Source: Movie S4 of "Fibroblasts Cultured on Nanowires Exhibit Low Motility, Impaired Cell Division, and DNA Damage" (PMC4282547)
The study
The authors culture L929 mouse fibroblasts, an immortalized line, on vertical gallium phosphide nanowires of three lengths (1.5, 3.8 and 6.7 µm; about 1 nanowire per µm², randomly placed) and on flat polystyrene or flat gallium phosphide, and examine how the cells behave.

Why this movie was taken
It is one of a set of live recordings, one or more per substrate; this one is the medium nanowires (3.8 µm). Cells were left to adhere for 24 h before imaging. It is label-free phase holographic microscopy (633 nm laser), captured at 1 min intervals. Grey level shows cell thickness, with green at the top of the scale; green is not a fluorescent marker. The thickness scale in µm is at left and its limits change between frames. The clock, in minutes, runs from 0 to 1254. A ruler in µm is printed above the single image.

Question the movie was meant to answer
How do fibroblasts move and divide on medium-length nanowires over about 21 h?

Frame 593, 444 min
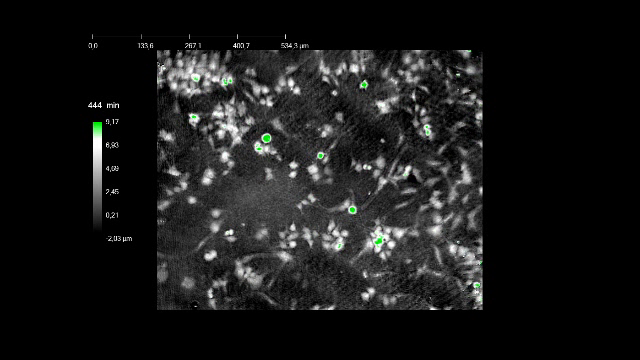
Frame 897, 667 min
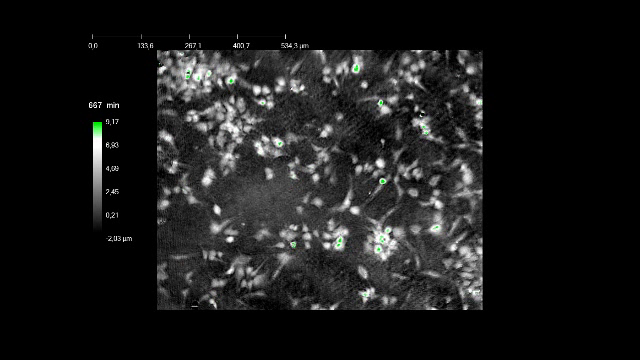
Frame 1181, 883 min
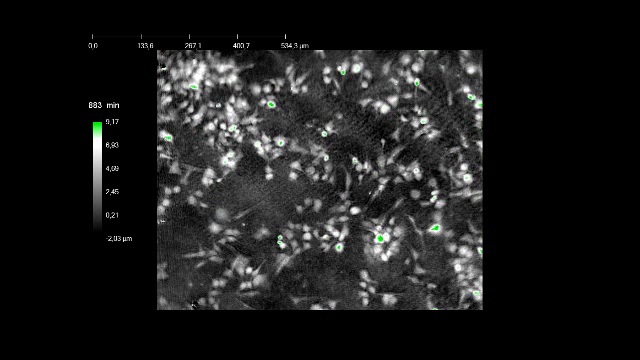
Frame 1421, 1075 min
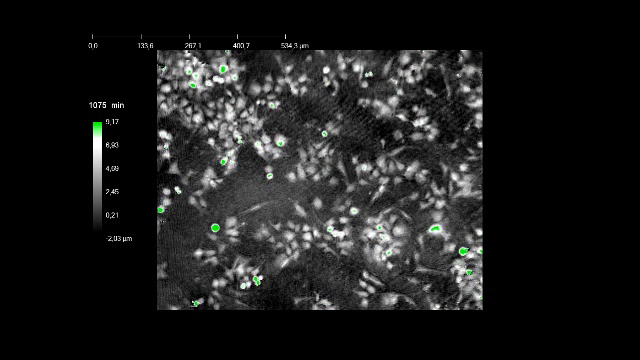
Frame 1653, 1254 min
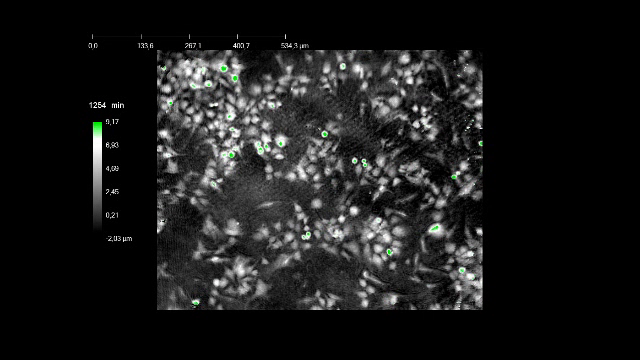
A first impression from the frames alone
Multi-lobed divisions come from unusually large cells and seem to become more frequent later. Large round cells break into three or more lobes at about 469, 580, 760, 1061, 1105 and 1105 min, while ordinary-sized cells cleave in two throughout. No such event was noted in the first 400 min. A lag of several hours before a rise is what a two-step mechanism predicts: cytokinesis fails on the wires, then the enlarged cell divides on extra spindle poles one cycle later. Rising cell number and uneven scrutiny over time could also produce the trend, and nuclei are not visible.

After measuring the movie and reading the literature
Giant cells split many ways; rise unproven
On medium-length nanowires all 11 divisions into three or more lobes that were found came from unusually large cells, but 11 events in one movie cannot show whether they became more frequent with time.

The rise over time that the finding proposes is not established, and its cause cannot be tested here, because nuclei and spindle poles are invisible and only one medium-wire field exists.

What is seen is that some very large round fibroblasts break into three or more lobes rather than pinching in two. All six listed events are real. I converted the display to thickness because the colour limits change at about frame 277, and scored strips in shuffled order without times. I had already seen the six events, and one early case was reclassified with its time visible, so the scoring was only partly blind.

Eleven multi-lobed events emerged. All 11 mothers have a large thick core, against 4 of 53 clear two-way cleavages. Size goes with lobing but does not fix it: those four large cells divided in two, and others rounded and respread.

The timing is ambiguous. Multi-lobed counts are 0,2,2,2,2,3 per 200 min while two-way divisions stay near 9. Two early cells decide the test: one lobes at 353-369 min and respreads, the other begins lobing at about 394 and separates near 454. Including both as early gives p=0.48; counting only separated cells gives 0 of 10 before 400 min and p=0.05. Neither a rise nor constancy is shown.

A lag after clock zero is not what the two-step idea requires, since the cells had already spent 24 h on the wires. Two mothers are large from clock zero. One lineage resembles the full sequence: a cell cleaves near 175 min, its halves appear to merge by 250 min, and a large cell at that place splits in three at 1057 min. Its core is 24 pixels at the first mitosis and 43 at the second. Another mother came instead from an apparently complete division.

The same screen found 5 clear multi-lobed events in 22 episodes on long wires, 0 of 15 on polystyrene and 0 of 17 on short wires; doubtful cases weaken this contrast from p=0.008 to p=0.07. Flat GaP could not be tested.

The source paper already shows aborted divisions making giant cells that later yield several daughters, 984 min after the first attempt, and cites this movie for the same on medium wires. Its figures count multinuclear cells and cell density, not multi-lobed divisions over time. Fibre-induced failure followed by multipolar division is documented with markers for chrysotile. What remains is a size count and one probable lineage.

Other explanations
True rise in multi-lobed fraction during the movie (about 35%): for, none before 353 min, none separated before 400, p=0.026-0.05 on the strictest counts, rank p=0.08; against, 2,2,2,2,3 afterwards, p=0.48 and 0.26 on wider counts, 4 of 5 clear S5 events end by about 640 of 1500 min. 11 events cannot exclude a 2- to 3-fold rise.
Constant fraction plus chance (about 65%): same data; not shown either.
Uneven scrutiny by the first reader (likely a part): five events were missed, three of them after 600 min, so misses were not only early. The lower colour limit after frame 277 makes later large cells stand out.
Neighbouring mitoses merged in the image (under 5%): A, B, E are isolated round cells.
Blebbing or dying cells (about 10-20% for the two early events): lobing is irregular and 436,230 respreads.
Wires splitting the cell in that same mitosis, without earlier failure (about 20%): does not alone explain the size; untested.
Fusion or polyploid cells inherited in the L929 line (about 15%): not excluded.

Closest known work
PMC4282547 (opened) is nearest: same movie and same sequence, shown on long wires and stated for medium. Left as new: the size count (11 of 11 against 4 of 53) and one probable medium-wire lineage.
PMC4891019 (opened by passages): chrysotile fibres; time-lapse shows cytokinesis regression, then multipolar mitoses of multinucleated cells into 2 to 4 daughters, often re-fusing. Same two steps with chromatin and centrosome markers; loose fibres and human cells.
PMC4686997 (opened by passages): same group, L929 on wires of varied density; most multinuclear cells at 1 per µm², failed cytokinesis offered as one cause; no multi-daughter time course in the passages read.
PMC6721694 (abstract only): heat-made polyploid cells divide multipolarly.

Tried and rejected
Raw green area as a measure: colour limits change at about frame 277. Clusters in the dense upper-left and lower clumps: not scorable. Automatic track count (195) as denominator: includes persistent bright cells and repeats, so 53 clear two-way cleavages were used; roughly 100 of the 161 reviewed events were neither clearly two-way nor multi-lobed, so the true fraction per mitosis is unknown. F as a descendant of the failed division at 235-260 min at (454,248): moving clump, not claimed. My first conclusion that 'none before 400 min' was plainly wrong: withdrawn after the fine strips, since it rests on one abort and one event just beginning. First detection run gave no output and was rerun.

